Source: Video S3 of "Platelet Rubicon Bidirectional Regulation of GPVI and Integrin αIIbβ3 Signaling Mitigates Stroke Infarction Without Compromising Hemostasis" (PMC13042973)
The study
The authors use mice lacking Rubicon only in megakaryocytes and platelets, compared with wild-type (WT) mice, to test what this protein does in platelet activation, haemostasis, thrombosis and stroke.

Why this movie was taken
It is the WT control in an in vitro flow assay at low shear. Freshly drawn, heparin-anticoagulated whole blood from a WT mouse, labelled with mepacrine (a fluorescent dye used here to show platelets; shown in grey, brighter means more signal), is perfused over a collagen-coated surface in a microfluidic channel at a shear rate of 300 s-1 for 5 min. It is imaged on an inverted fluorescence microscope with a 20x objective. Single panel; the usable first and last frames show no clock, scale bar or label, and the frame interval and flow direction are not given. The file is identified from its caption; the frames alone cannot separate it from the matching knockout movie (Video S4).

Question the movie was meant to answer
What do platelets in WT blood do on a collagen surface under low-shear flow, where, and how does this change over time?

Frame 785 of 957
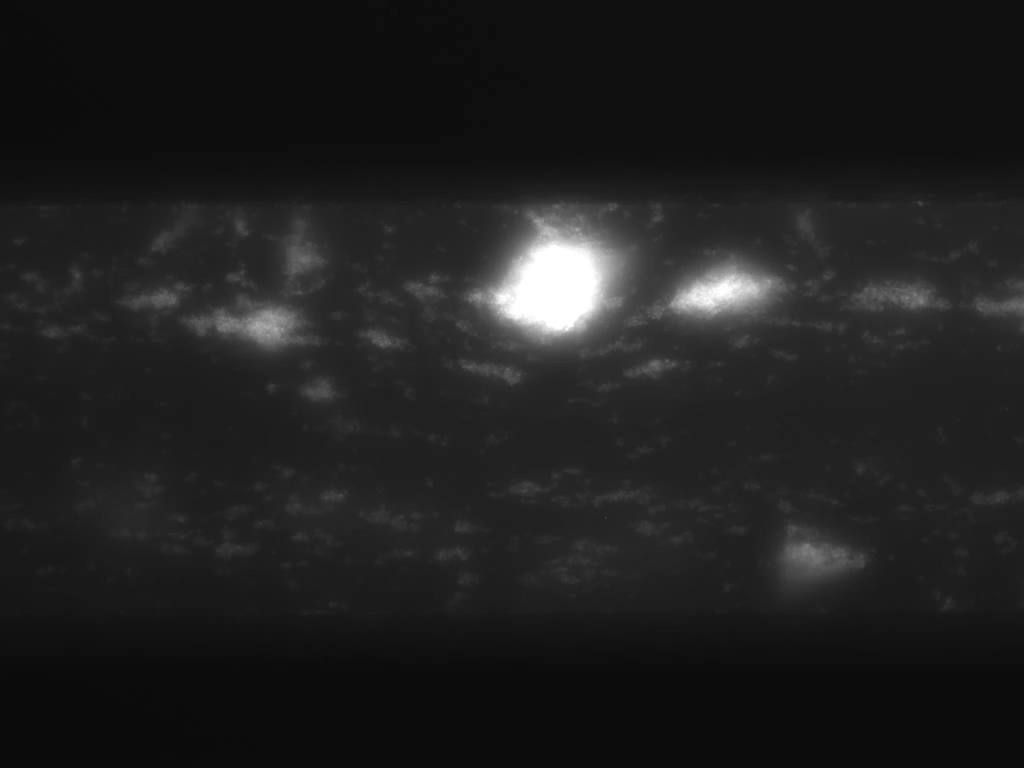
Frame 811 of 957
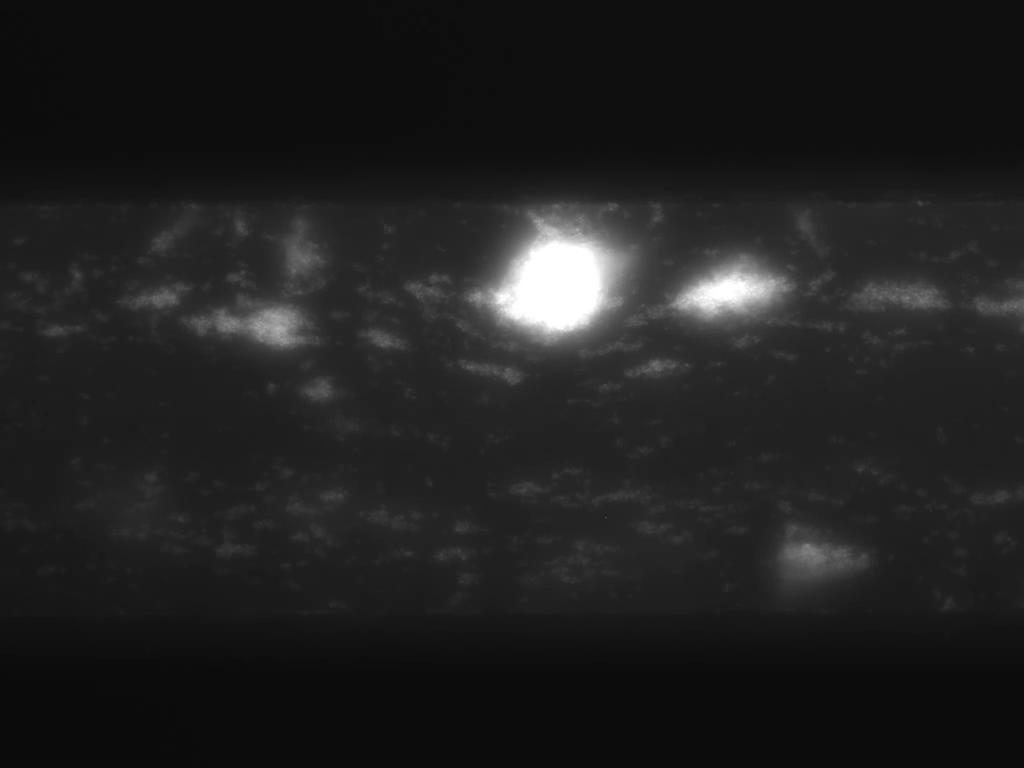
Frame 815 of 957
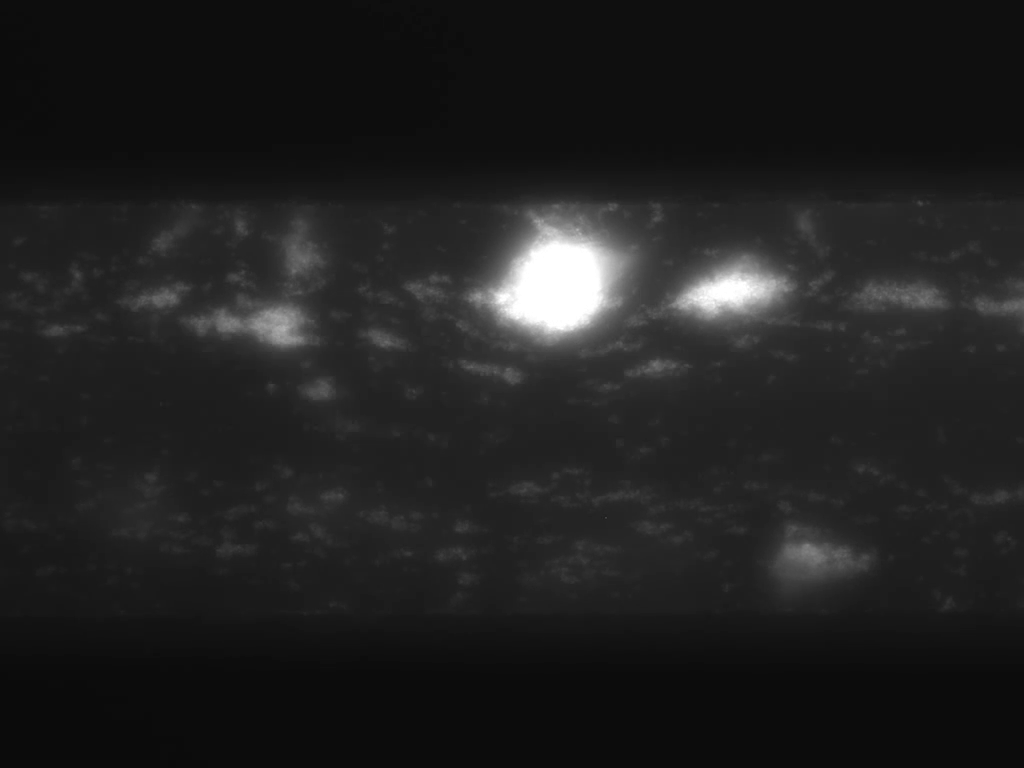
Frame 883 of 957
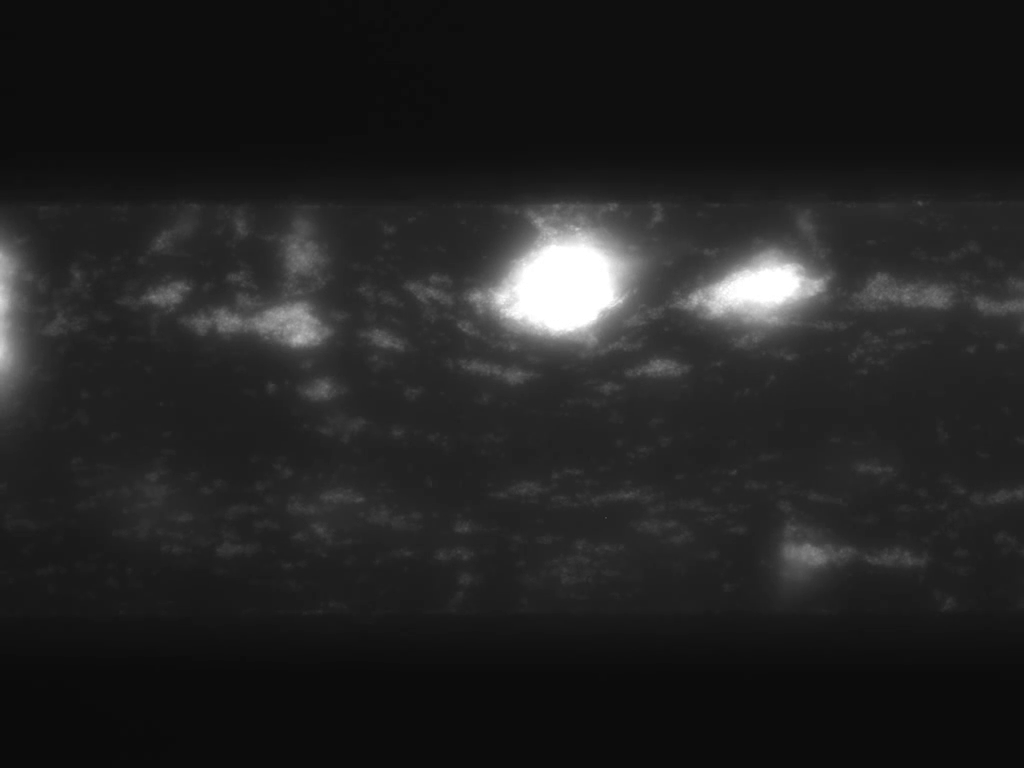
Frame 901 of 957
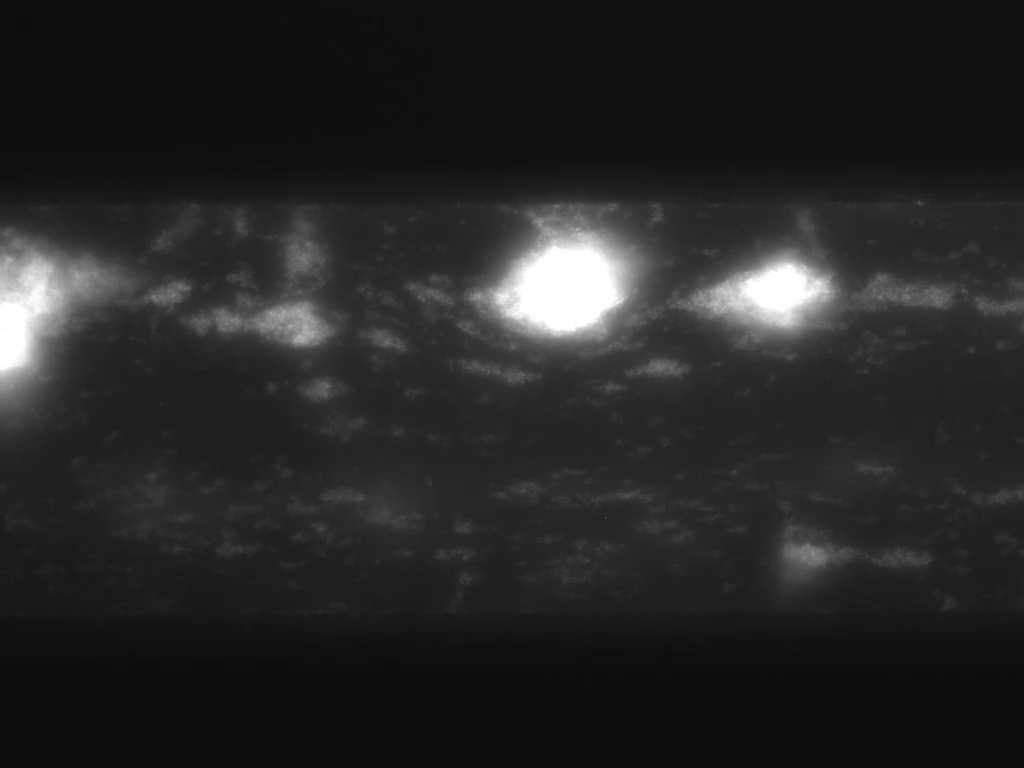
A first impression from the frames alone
Two thrombi under the same flow take opposite shapes: a downstream head with an upstream tail, and an upstream base with a downstream tail. Seen: the tapered neighbour moves its bright bulk downstream and leaves a thinning tail upstream, ending as a round head. The triangle keeps a blunt, stationary upstream face and narrows downstream into a tail with a distal clump. Inference: anchorage may be distributed differently. The neighbour would be a mobile mass tethered by a few upstream contacts, while the triangle has a firmly held base that sheds its loose lee-side platelets. This would be two modes of mechanical failure within one WT sample: internal creep and redistribution, versus tail embolisation. Directional platelet addition at the neighbour's far end could produce part of its shape.

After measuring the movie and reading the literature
Two clots slide downstream, ending oppositely shaped
In one wild-type blood sample two platelet clumps end with opposite outlines: both have a downstream part that creeps with the flow, but one kept its upstream base fixed while the other slid almost as a whole before its rear came to rest.

On a collagen surface, platelets pile into thrombi that must hold against passing blood. The first reader saw two piles in one wild-type sample end with opposite outlines and proposed two kinds of mechanical failure. Adhesion, local flow and single platelets cannot be read from this movie, so cause stays untested, and there is only one pair.

The outlines are real. The neighbour turns from upstream-weighted to downstream-weighted (skewness +2.31 at frame 711, -0.85 at 957), while the triangle becomes more upstream-weighted (+0.35 to +1.91). Flow runs left to right in the paper's figure, and isolated platelets stay put.

The contrast in mechanism is only partly supported. In 2 of 2 masses the lee creeps downstream, at 0.17 and 0.19 px/frame in frames 801-861. The triangle's base feature stays fixed from 649 to 955, though its upstream edge shifted slightly against the flow before frame 801. The neighbour was different: its rear moved with the rest and came to rest only in the last 2 of 5 windows, and before 801 it had no clear rear-to-front gradient. That fits the reader's idea of a mobile mass beside a firmly based one, but anchorage itself was not seen.

The head is not made only by new capture: upstream signal halves while downstream signal rises, and texture translates. Total signal still rises nearly fourfold, so capture probably contributes, and saturation inflates the head's roundness.

The triangle slipped once, at frames 867-871: a neck opened and 28-40% of the lee signal was lost, depending on the background used. Most stayed and kept creeping. So "shedding" is only partly right, and one event does not make a failure mode.

Elsewhere, downstream creep is clear in 1 of 3 other panels (high-shear knockout), early only in the high-shear wild-type panel, and absent in the low-shear knockout movie. Both shapes are common in the high-shear wild-type panel (16 against 13 of 55 masses). The neighbour also sits behind a giant mass and was fastest about when a large embolus arrived, so local flow may matter.

The paper's flow figure and text report only area coverage. The nearest opened paper models looser thrombus parts deforming downstream and pinching off; a human study saw detachment and reorganisation only at 3500 s-1. What remains new is a single observed pair, a modest case of a known kind.

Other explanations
1. Two distinct failure modes (the reader's: creep versus tail embolisation), about 20%. For: the whole neighbour slid until about 861 while the triangle base held; the abrupt slip and signal loss were seen in the triangle only. Against: the triangle's lee also creeps smoothly before and after the slip at comparable speed (0.19 against 0.17, frames 801-861), and most of it stays. One slip event cannot define a mode.
2. Neighbour's head is only new capture, about 5%. For: total signal rises 3.8-fold. Against: textured ridges translate in the kymographs, and upstream signal halves while the head grows. Texture is not single platelets and the core is saturated, so the share of capture is unknown.
3. Local flow difference, about 12%. For: the neighbour lies behind the giant mass and its front is fastest at 861-901, about when a large embolus enters at the left. Flow not measured; untested.
4. Artefact (drift, saturation, focus, splice), under 3% for the motion. Null patches hold still, no duplicate frames. Saturation does inflate the roundness of the head; part of the triangle's lower-left outline is out-of-focus light.

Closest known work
Nearest: PMC7224566 (opened), a phase-field model in which low-density thrombus parts deform downstream and small pieces detach. Same: looser material moving downstream, pinch-off. Differs: simulation. Left as new: only this observed pair of opposite end shapes in one field, and a slipped piece that mostly stayed attached.
PMC10275038 (opened): viscoelastic thrombus model, bonds against drag; pieces embolise or lodge further on. Simulation, high-shear stenosis.
PMC13453558 (opened): human clots at 300-3500 s-1; detachment and reorganisation in 6 of 16 clots at 3500 s-1, none at lower shear. Differs: tissue factor and fibrin; here one slip at 300 s-1 in heparinised mouse blood.
PMC9604507 (opened): review of a packed core with a loosely, transiently adherent shell.
PMC5576334 (opened): integrin mutant with detaching thrombi in vivo.
PMC13218622 (opened): aggregation model at 300 and 1500 s-1 that ignores clot deformation.

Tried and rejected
My first wording, that both masses have an upstream part held throughout, was withdrawn: the neighbour's rear moved in 3 of 5 windows. Tracking at y 325-340 mostly missed the neighbour's core and gave near-zero motion; repeated at y 288-308. Threshold skew failed to segment the saturated neighbour; replaced by fixed boxes. Lumen flicker did not settle whether flow was constant. WT against KO creep not pursued: one low-shear movie each, and S4 shows no net late motion. The other masses of this movie were not tested one by one for a rear-to-front gradient.

